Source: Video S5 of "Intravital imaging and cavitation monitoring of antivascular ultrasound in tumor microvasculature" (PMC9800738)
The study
The authors implant human FaDu squamous carcinoma cells in a dorsal skinfold window chamber in nude mice, inject microbubbles into the blood, expose the tissue to focused ultrasound at 1, 2 or 3 MPa, and watch the small vessels by multiphoton microscopy while recording bubble acoustic emissions.

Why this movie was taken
It is an example of live imaging during treatment, here tumour tissue at 2 MPa in an anaesthetised mouse. Green is GFP in the tumour cells; red is 2 MDa TMR-dextran injected into the bloodstream to show the vessels. The microbubbles (Definity) are not labelled. Single optical plane, chosen 30-75 µm deep, about 1.1 s per frame, for about 5 min (clock in frames). Ultrasound (about 1 MHz, 5 ms bursts every 10 s for 3 min) starts 10 s after bubble injection; its exact start on the clock is not marked. Field about 509 µm wide; scale bar 100 µm.

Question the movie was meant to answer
What, if anything, happens to the tumour vessels, their blood flow and the dye during and after ultrasound, where and when?

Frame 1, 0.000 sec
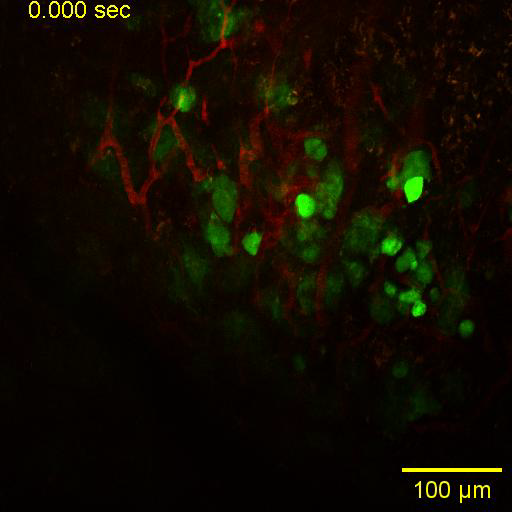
The system is a small human squamous carcinoma growing in mouse skin and fed by the host's microvessels. A thin endothelial layer, often poorly supported by pericytes in tumours, keeps plasma inside while oxygen and nutrients pass out to the cancer cells. The 2 MDa dextran is large enough that an intact wall should largely retain it, so it reports both which lumens contain plasma and where a wall has opened. The experiment adds unlabelled, gas-filled microbubbles to the blood. Ultrasound makes them oscillate or collapse against the endothelium, which could tear the wall, provoke constriction or stop flow.

At this moment the network looks largely intact. TMR-dextran outlines slender, angular, branching capillaries roughly 5-10 µm across at the tumour's edge, with wider, fainter vessels probably running slightly out of focus among the tumour cells. GFP-expressing cells lie singly and in clusters close to these vessels; their uneven brightness probably combines differing expression and depth. Dextran is hazier between cells in the central cluster, which could be vessels outside the plane or some leak already present, so later leakage must be judged against this baseline. Filled lumens show that plasma has reached them, but one frame cannot show that blood is flowing.

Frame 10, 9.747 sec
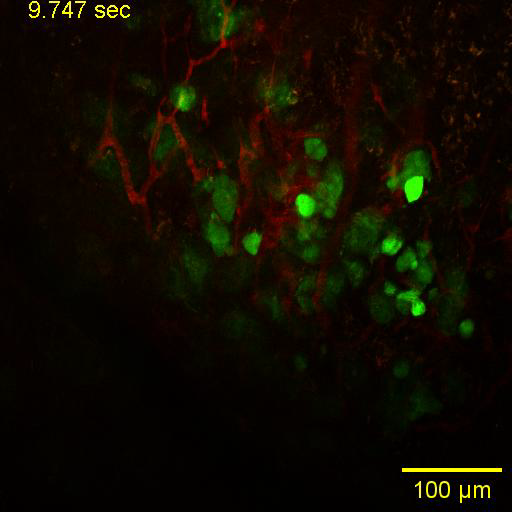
The tumour's microvessels hold steady over these ten seconds: the angular capillaries at the tumour edge keep their branches, their approximate width and their TMR-dextran filling, and no new dye spreads between the cancer cells. The endothelium is therefore retaining the large dextran at this resolution, with no visible constriction or loss of plasma from a lumen.

Blood is moving in these capillaries. Small dark gaps in the dextran, probably red cells excluding dye, change place completely from one frame to the next, most clearly in both limbs of the V-shaped capillary and in the limb running from it toward the central cluster. Red cells must be passing faster than one frame can follow, so direction and speed stay unresolved.

The wide vessel beside the central cluster looks slightly clearer along its upper part, but nearby GFP-expressing cells stay almost still, so a small depth change explains this better than a vessel response. The dextran haze in the central cluster does not grow, which argues against a fast ongoing leak there but still allows out-of-plane vessels or older leakage. Either ultrasound has not begun, or any early bursts have not visibly damaged these walls.

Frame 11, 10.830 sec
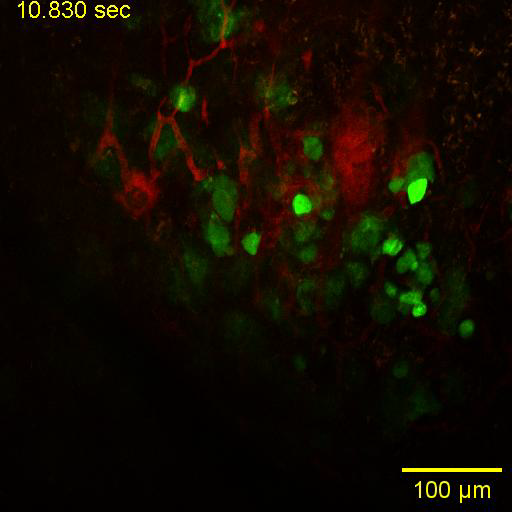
The walls of at least two tumour microvessels have abruptly opened, letting plasma into the tissue within about one second. TMR-dextran now forms a cloud roughly 45 by 100 µm around the wide vessel, and a second, smaller one about 40 µm across at the junction of the V-shaped capillaries. Diffusion of 2 MDa dextran would be far too slow for this, so blood pressure or bubble-driven flow probably pushed plasma through tears.

GFP-expressing cells on either side of the large cloud move apart by about 3-4 µm, and a dim cell group beside it largely disappears, probably pushed out of the plane. Opposite displacements fit local swelling better than breathing.

Two separate sites opening within one frame suggests an ultrasound burst collapsing or violently expanding microbubbles inside these vessels, although the bubbles are unseen. Most other capillaries keep their dye, so damage is focal. The wide vessel's lower stretch fades, through lost filling or displacement.

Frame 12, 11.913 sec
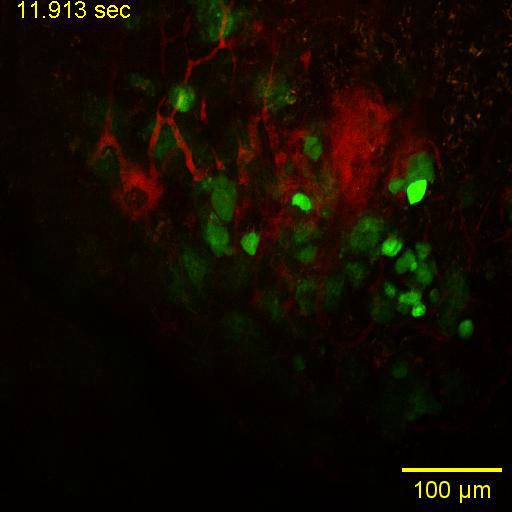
The torn wide vessel keeps bleeding plasma into the tumour. Its TMR-dextran cloud pushes roughly 15-20 µm further along its upper edge and out to one side, engulfing the thin capillary there, and its area grows by about 60%. Bursts last 5 ms and come 10 s apart, so if one burst opened the wall, this second of growth falls between bursts. That favours blood pressure driving plasma through a persistent tear, fed by a vessel still supplied upstream, over bubble-driven flow alone. Dark patches within the cloud are probably cells or dense matrix that exclude the dextran.

The smaller cloud at the V-junction also keeps growing, roughly doubling its area to about 50 µm across. It does not fill evenly: a dark, rounded body at its centre loses dye while the rim brightens. Packed blood cells in a ballooned or torn junction could exclude the dye there, and trapped gas is another possibility.

In the central cluster, the brightest GFP-expressing cell changes from rounded to bean-shaped and a small neighbour fades, while dextran brightens in patches nearby. Swelling probably tilts or squeezes these cells through the plane, though cell injury is possible. The angular capillaries remain filled and unchanged in width.

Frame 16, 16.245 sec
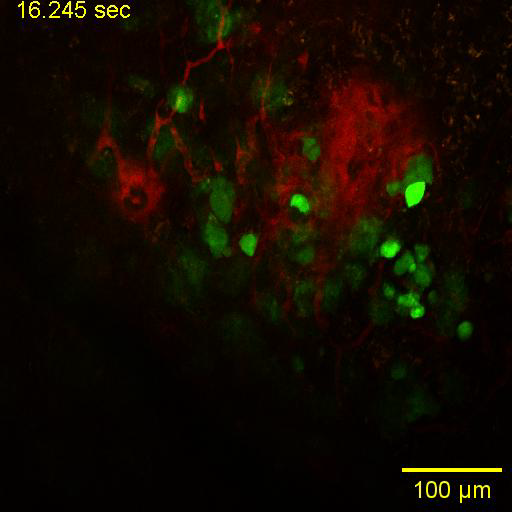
Flow in the capillaries between the two leaks drops almost to a standstill about four seconds after the rupture. Until about 14 s the dark gaps in the limb running from the V toward the central cluster are replaced in every frame. From about 15 s the same gaps persist from frame to frame, leaving the limb dim and patchy, and the V's own inner limb slows at about the same time. Nearby GFP-expressing cells stay in focus, so a plane shift is unlikely. Plasma escaping at the tears has probably removed the pressure difference that drove red cells through, or packed red cells are raising resistance. The angular segment leading toward the tumour's edge stays filled, so the change is local.

The torn wide vessel still leaks, but the plasma front is slowing. Its TMR-dextran cloud now spans roughly 110 by 145 µm, reaching the bright GFP-expressing cells on one side and thinning toward the central cluster. Most of this spread happens in the first two seconds, as expected if tissue pressure rises and opposes the leak. Dark, rounded islands inside the cloud are most likely cells around which plasma is flowing.

The smaller cloud widens only slightly. Its dark centre clears, then regains a dye-filled core inside a dark rim, so plasma still reaches the junction.

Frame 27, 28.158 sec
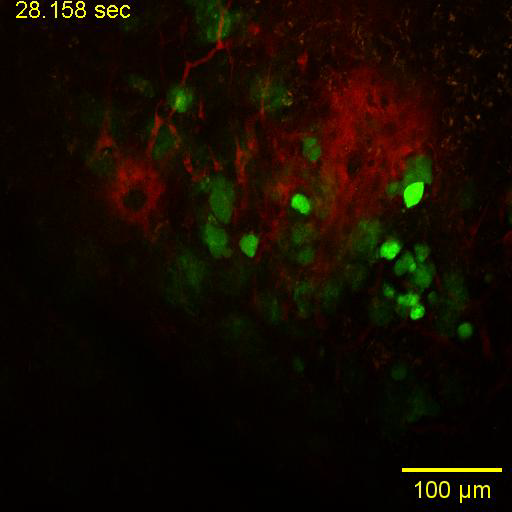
Plasma now creeps from the stalled capillaries toward the smaller tear. Dye segments in the limb nearest the central cluster, separated by dark gaps that are probably packed red cells, drift toward the apex of the angular capillaries at about 0.6 µm/s, and those in the V's inner limb drift from that apex toward the leak at a similar rate. From about 24 s the outer limb carries dye toward the leak too, at roughly 2 µm/s. With both limbs draining into the junction, the breach is acting as the outlet. In chick-membrane vessels under similar ultrasound, red cells were also drawn toward the rupture, and sustained leakage accompanied sustained flow reversal [PMC10945333]; whether either limb reversed here is unknown, because the starting direction was not visible.

The dark core of this leak loses its dye by about 23.8 s and becomes a smooth disc some 22 µm across, probably packed blood cells or early clot, though gas is possible.

A dark lumen between the angular capillaries and the large cloud fills brightly near 18 s, then darkens by about 20.6 s. It is therefore open to a brief plasma pulse, which argues against permanent collapse.

The large leak creeps only about 10 µm outward and no new rupture appears. The bean-shaped GFP-expressing cell looks rounder again, favouring reversible displacement over injury.

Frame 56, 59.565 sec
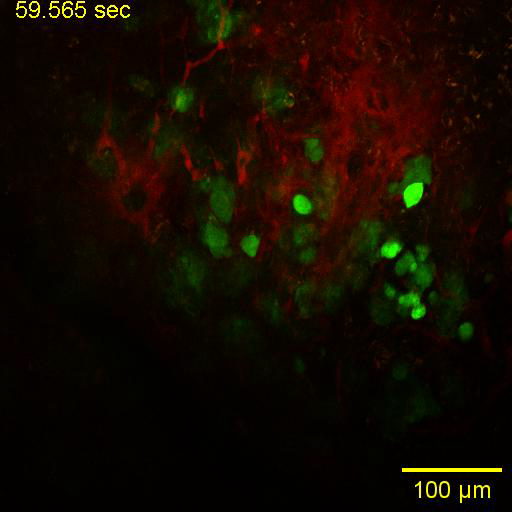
Leaked plasma now redistributes more than it is replaced. The large TMR-dextran cloud dims and its boundary blurs, while a haze more than doubles in brightness over the 50-70 µm beyond its upper edge. Dimming beside brightening fits plasma seeping through the matrix and argues against bleaching as the main cause. The smaller cloud also fades around its dark disc, consistent with a dwindling supply.

Flow around the leaks is slow but now has a direction. A plasma pulse enters the dark lumen beside the large cloud at its lower end near 50 s, climbs about 60 µm to the bend by 55 s, roughly 15 µm/s, and fades by 59.6 s. In the opposite limb, dye segments shuttle back and forth by several micrometres between about 33 and 50 s, as expected where the driving pressure is nearly balanced. In the V-shaped network the dark gaps keep creeping toward the smaller tear at about 1 µm/s, and the angular segment stays filled.

No new rupture appears. The tissue jerks very slightly near 30 and 50 s, which would fit bursts repeating at multiples of 10 s after the first rupture. The formerly bean-shaped GFP-expressing cell becomes a smooth oval, further favouring reversible deformation.

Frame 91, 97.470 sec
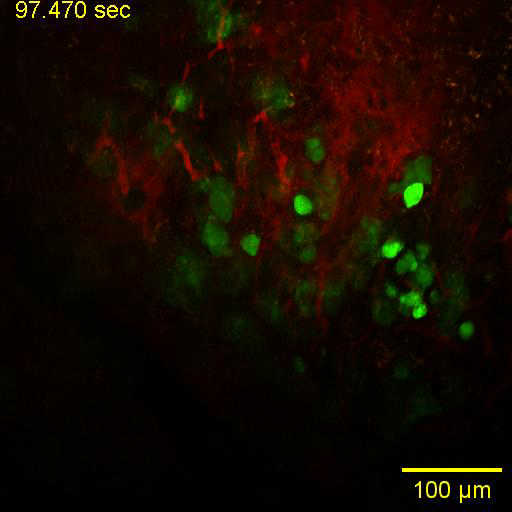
Plasma is returning to part of the injured network while another part stalls, so flow is being redistributed rather than simply shut down. The formerly dark lumen beside the large leak begins refilling with TMR-dextran near 78 s, is a continuous column about 50-60 µm long by 91 s, then turns patchy again by 97 s as new plasma arrives at its lower end. No new cloud forms around it, so its wall appears to retain the dye. The capillary between the angular segment and the central cluster also rejoins into a longer line, its dye still creeping toward the apex at 1-2 µm/s, and a thin vessel below the cluster becomes visible.

Meanwhile a dark plug moves into the angular segment. From about 77 s a gap enters at the end farthest from the V and travels some 20-25 µm toward it by 82 s, pushing the plasma ahead. It then stops, leaving a gap about 20 µm long between fixed dye columns. This confirms supply toward the V, and a travelling gap favours packed red cells over local constriction. Its arrest suggests flow in this feeder has almost ceased, and the V's inner limb loses most of its dye over the same period.

Both leaks keep fading, the smaller enough to re-expose its outer V-limb, which fits dispersal outpacing resupply. GFP-expressing cells stay in place, so tissue movement is an unlikely cause.

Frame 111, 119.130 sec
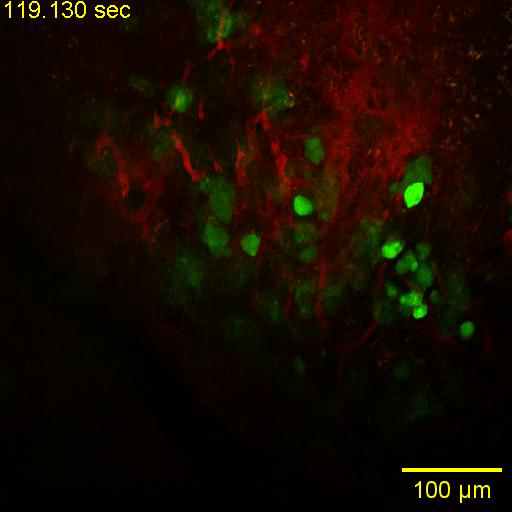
The large leak receives fresh plasma again. Between about 104 and 110 s TMR-dextran brightens by roughly a fifth in a strip along the course of the wide vessel, after more than a minute of steady fading, and then stays at the new level. The cloud spreads little further. The rise takes several seconds rather than one frame, which fits returning flow feeding the old tear better than a new rupture.

That return is visible nearby. In the lumen beside the large leak, a plasma front climbs from the lower end to the bend between about 97.5 and 101 s, then the lumen stays a continuous column roughly 60 µm long until about 118 s. By 119 s dark gaps split it again, probably red cells entering the plasma column. No new cloud forms along it, strengthening the view that its wall holds the large dextran.

A thin branched vessel, about 50 µm long, emerges intermittently below the tight group of bright GFP-expressing cells. Those cells barely move, so plasma re-entry is more likely than a plane shift. The angular segment keeps its stationary gap, so recovery is uneven.

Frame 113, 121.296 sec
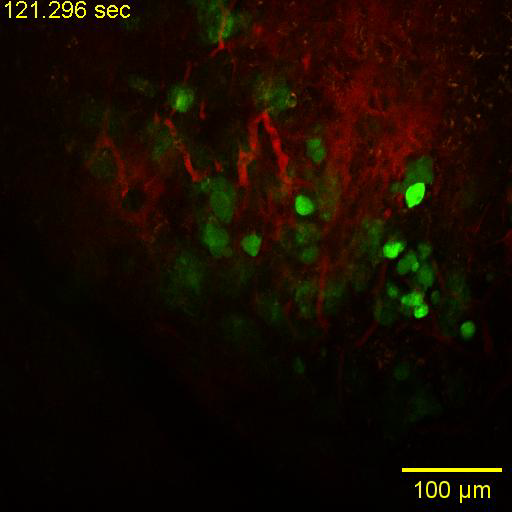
The tissue jerks and plasma re-enters both limbs of the hairpin-shaped capillary beside the large leak at the same moment. GFP-expressing cells in and around the central cluster shift by about 2-3 µm in one frame near 120.2 s and recover about half of this a second later, while cells toward the tumour's edge barely move. In that same frame TMR-dextran brightens the opposite, patchy limb up to the shared bend, and it rejoins the limb nearest the leak into a roughly 60-65 µm column. The moment falls about eleven 10 s intervals after the first rupture, so a burst probably displaced the tissue and cleared red cells from the lumens, although the bubble is unseen.

The near-simultaneous refill supports the two limbs being one continuous path, as their shared bend suggests. Such quick clearing of the dark gaps favours mobile red cells over a fixed clot or lasting constriction.

Meanwhile the capillary between the hairpin and the V breaks briefly into segments with a duller middle stretch. The displacement itself could move a vessel this thin partly out of the plane, so a flow change there is uncertain.

The large cloud does not grow and no new one forms, so the refilled walls still retain dextran.

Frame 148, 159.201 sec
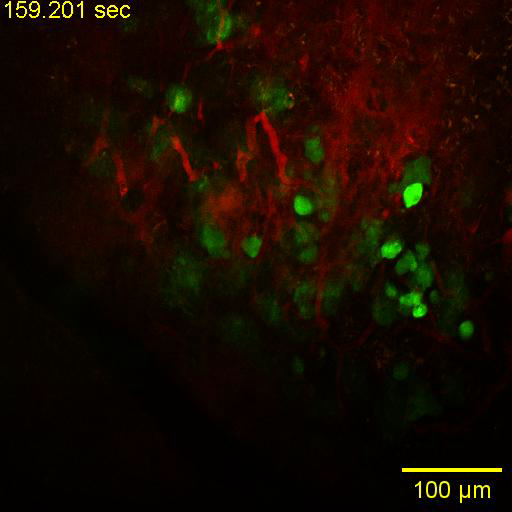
A new breach opens abruptly in the tumour microvasculature, about 130 s after the first. In one frame at 139.7 s TMR-dextran spills into the tissue just below the hairpin's limb farther from the large leak, roughly 45 by 25 µm at first and 60 by 45 µm by 145 s. Its core triples in brightness by about 150 s and keeps brightening to 159 s, while the strands toward the central cluster peak near 147 s and begin to fade. The onset falls thirteen 10 s intervals after the first rupture, so another ultrasound burst acting on a bubble is the likely cause, though the bubble and source vessel are not resolved.

The large, dim GFP-expressing cell there loses its outline in that same frame. Its GFP first blurs with little loss, then halves over about ten seconds and keeps falling, as dextran occupies its place. Gradual loss after blurring fits a ruptured or permeabilised cell releasing soluble GFP better than sudden displacement, but plasma pushing it slowly out of plane would look similar. Its neighbours stay in focus.

The hairpin limb beside the new leak is well filled when the breach opens, loses dye near 146 s and ends dimmer; the other limb stays filled. From about 145 s a dark column enters the outer V-limb from the tumour edge and creeps toward the smaller leak at roughly 0.6 µm/s, probably packed red cells. The large leak does not grow.

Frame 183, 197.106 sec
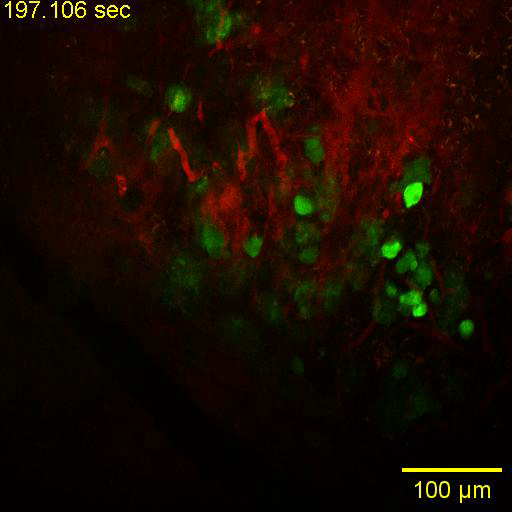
The second leak keeps enlarging, slowly and without a pause. Its TMR-dextran core brightens steadily from 159 to 197 s, and the cloud reaches down between the two GFP-expressing cells below it, spanning roughly 50 by 80 µm, while the strands toward the central cluster fade. This fits plasma seeping through a persistent opening after the abrupt rupture, perhaps helped by later bursts; dye drifting in from another depth is also possible. The two cells keep their GFP and positions.

Perfusion stays unstable. The hairpin limb nearest the large leak loses dye at 172 s and is filled again two seconds later, favouring passing red cells over a fixed clot. From about 180 s its dark gaps change in every frame, so red cells are moving through it quickly again. In the outer V-limb the dark column advances toward the smaller leak at about 0.5 µm/s, shortening the plasma ahead of it, and new plasma follows behind by about 195 s: this limb is crawling, not sealed. A vertical vessel below the hairpin loses dye in its lower part near 181-188 s and again from 195 s.

A diffuse dextran haze has also built up beyond the smaller leak toward the tumour's edge, to about twice its starting level, probably fed from outside the plane. The large leak does not expand.

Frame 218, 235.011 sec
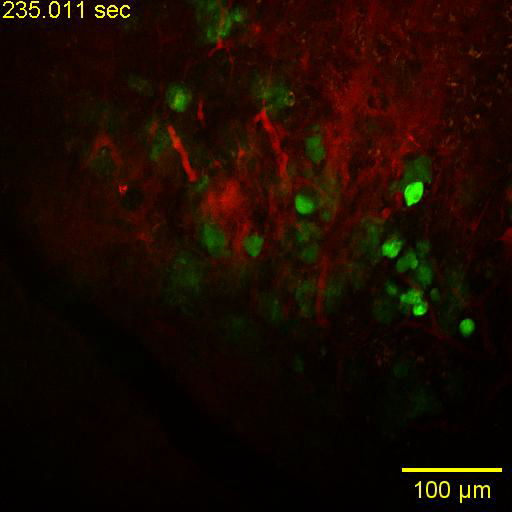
With dye entering some vessels while draining from others, the tumour's flow keeps shifting rather than shutting down. The hairpin limb beside the second leak loses most of its TMR-dextran in one frame near 202.5 s and ends as faint fragments. Its partner limb stays filled, with dark gaps that change in every frame, so red cells are probably passing through it, and it briefly shows a side branch at its lower end around 217-222 s. The vertical vessel in the central cluster refills from about 207 s and by 220-229 s is a column about 65 µm long, while a thin branch below the tight GFP-positive group empties near 218-224 s. GFP-expressing cells hold their places, favouring plasma and red-cell redistribution over a focal shift.

In the outer V-limb the dark column slides on toward the smaller leak at about 0.5 µm/s. It compresses the plasma ahead of it into a bright spot against the dark disc, while plasma follows behind it from the tumour edge. This looks like red cells packing against a blocked outlet.

If ultrasound caused the rupture at 10.8 s, the 3 min treatment ended by about 191 s, so these changes would not need ongoing bursts. The second leak nevertheless keeps brightening, and the haze toward the tumour's edge keeps rising, so plasma is still escaping. No new breach appears.

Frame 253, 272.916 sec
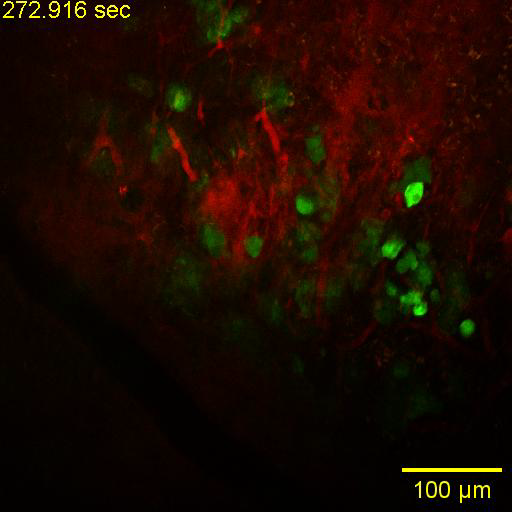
The second leak widens again, probably about 50 s after the last burst. From about 240 s TMR-dextran rises between its core and the central GFP-expressing cells, in fine strands that merge into haze, and by 273 s the cloud covers nearly twice its earlier area, roughly 90-95 µm across. Almost simultaneously, near 242.6 s, the hairpin limb nearest the large leak loses its bright plasma column in a single frame, and the vertical vessel in the central cluster begins to fade a second later. A sudden drop of pressure or rerouting in a shared supply, with plasma diverted through the existing opening, could link these events; a fresh tear without ultrasound is also possible. The strands could be plasma tracking through matrix or capillaries refilling.

Flow still stops and starts afterward. The limb and the vertical vessel return partly near 260 s and weaken again near 266 s. By 273 s the limb is a bright column about 70 µm long, while the vertical vessel recovers only faintly. GFP-expressing cells stay in place, though slight depth shifts could contribute.

Plasma also returns elsewhere: the inverted-V capillary at the tumour edge keeps clearer limbs, and an oblique vessel about 40 µm long reappears below the tight GFP-positive group near 251 s. The large leak does not spread.

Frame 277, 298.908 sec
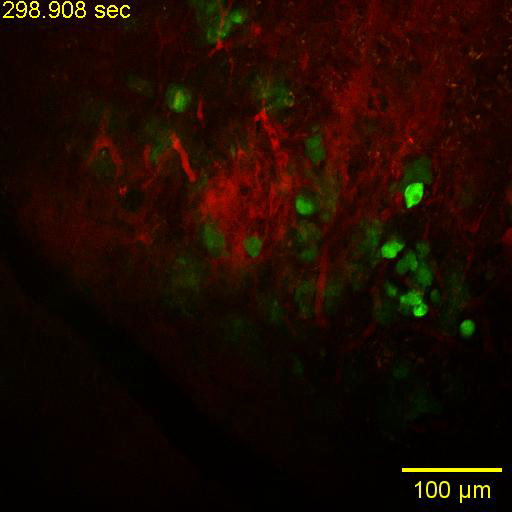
The second leak is still feeding plasma into the tissue, now more slowly, probably more than 100 s after the last burst. Its TMR-dextran core has nearly levelled off, but the haze keeps rising toward the hairpin and in the spaces between cells, reaching roughly 90-100 µm across by 299 s. The fine strands merge into this haze around dark, rounded islands, which favours plasma tracking through matrix around cells over refilling capillaries. The wall has therefore probably not sealed, although dye drifting from another depth could contribute. The two GFP-expressing cells below keep their shape.

A long-dark part of the V-shaped network reopens. Near 287 s dye enters a 20-30 µm stretch of the V's inner limb within one frame and stays, and an oblique thin line joins it, so this limb was not permanently closed. The neighbouring capillary toward the second leak, in contrast, stays bright with an almost fixed pattern, suggesting stagnant plasma: a filled lumen need not be flowing.

The hairpin limb nearest the large leak splits near 277 s, is continuous by 286-290 s, then breaks up again by 299 s. The vertical vessel in the central cluster strengthens into a column roughly 65 µm long, so these two no longer change together, which weakens a common supply.

The large leak does not expand: the injury is focal and lasting, without complete vascular shutdown in this plane.

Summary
Host microvessels feed this tumour, and their endothelium normally keeps 2 MDa dextran in the plasma. Until 9.7 s the dextran stayed largely within lumens, apart from a haze in the central cluster, and red cells moved quickly through the capillaries. At 10.8 s two sites opened within about one second. Plasma poured out fast for two seconds, then slowed, and nearby GFP-expressing cells shifted or deformed. By about 15 s the capillaries between the leaks had almost stopped; plasma and packed red cells then crept at about 0.5-2 µm/s toward the smaller tear, where a dark disc about 22 µm wide formed. From about 50 s the hairpin limb beside the large leak filled and emptied repeatedly, and a dark plug lodged in the V's feeder at 77-82 s. Both early leaks faded, although the large one was partly refed at 104-110 s. A third breach opened in one frame at 139.7 s, where a GFP-expressing cell lost its outline. It kept leaking, widened from about 240 s and reached 90-100 µm across by 299 s. Injury was focal and lasting, with perfusion redistributed rather than abolished.

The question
The movie answers this largely for leakage and partly for flow. It clearly shows sudden focal leakage at the wide vessel and V-shaped junction (9.7 versus 10.8 and 11.9 s) and below the hairpin (138.6 versus 139.7 s; growth at 197, 273 and 299 s). Dye gaps also show near-arrest from about 15 s, slow movement toward the smaller leak (16-60 s, and 145-235 s in the outer V-limb), and a plasma pulse climbing the hairpin limb (50-55 s). Fast flow speed and its original direction are not resolved, nor is constriction reliably separated from plasma displacement. Small tissue jerks recur on a 10 s clock from 10.8 to about 150 s and not after 195 s, and the ruptures at 10.8 and 139.7 s fall on it. Ultrasound is therefore their likely cause, though bubbles are unseen and there is no untreated control here. The widening at 240 s probably came after treatment.

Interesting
First, the large, dim GFP-expressing cell at the third breach loses its outline in the frame when dextran arrives. Its GFP then halves over about ten seconds while its neighbours persist, as if it were permeabilised; slow displacement out of plane remains possible. Confidence in cell injury is moderate; a membrane-impermeant nuclear dye with fast z-stacks would test it.

Second, the third breach widens at about 240 s, almost as the hairpin limb loses its plasma column in one frame and the vertical vessel starts to fade. A pressure change in a shared supply could reopen an injured wall without ultrasound. Confidence in the timing is high, in the link low; labelled red cells and platelets with fast line scans would separate rerouting, plugs and clots.

Third, from about 110 s a broad dextran haze builds beyond the smaller leak toward the tumour's edge, tripling in brightness by 299 s and outlining a dark diagonal band. An out-of-plane leak could be spreading along matrix, with the band a dye-empty vessel or a tissue barrier. Confidence is high for the haze, low for the band's identity; z-stacks with endothelial and collagen imaging, plus a sham-ultrasound control, would help.

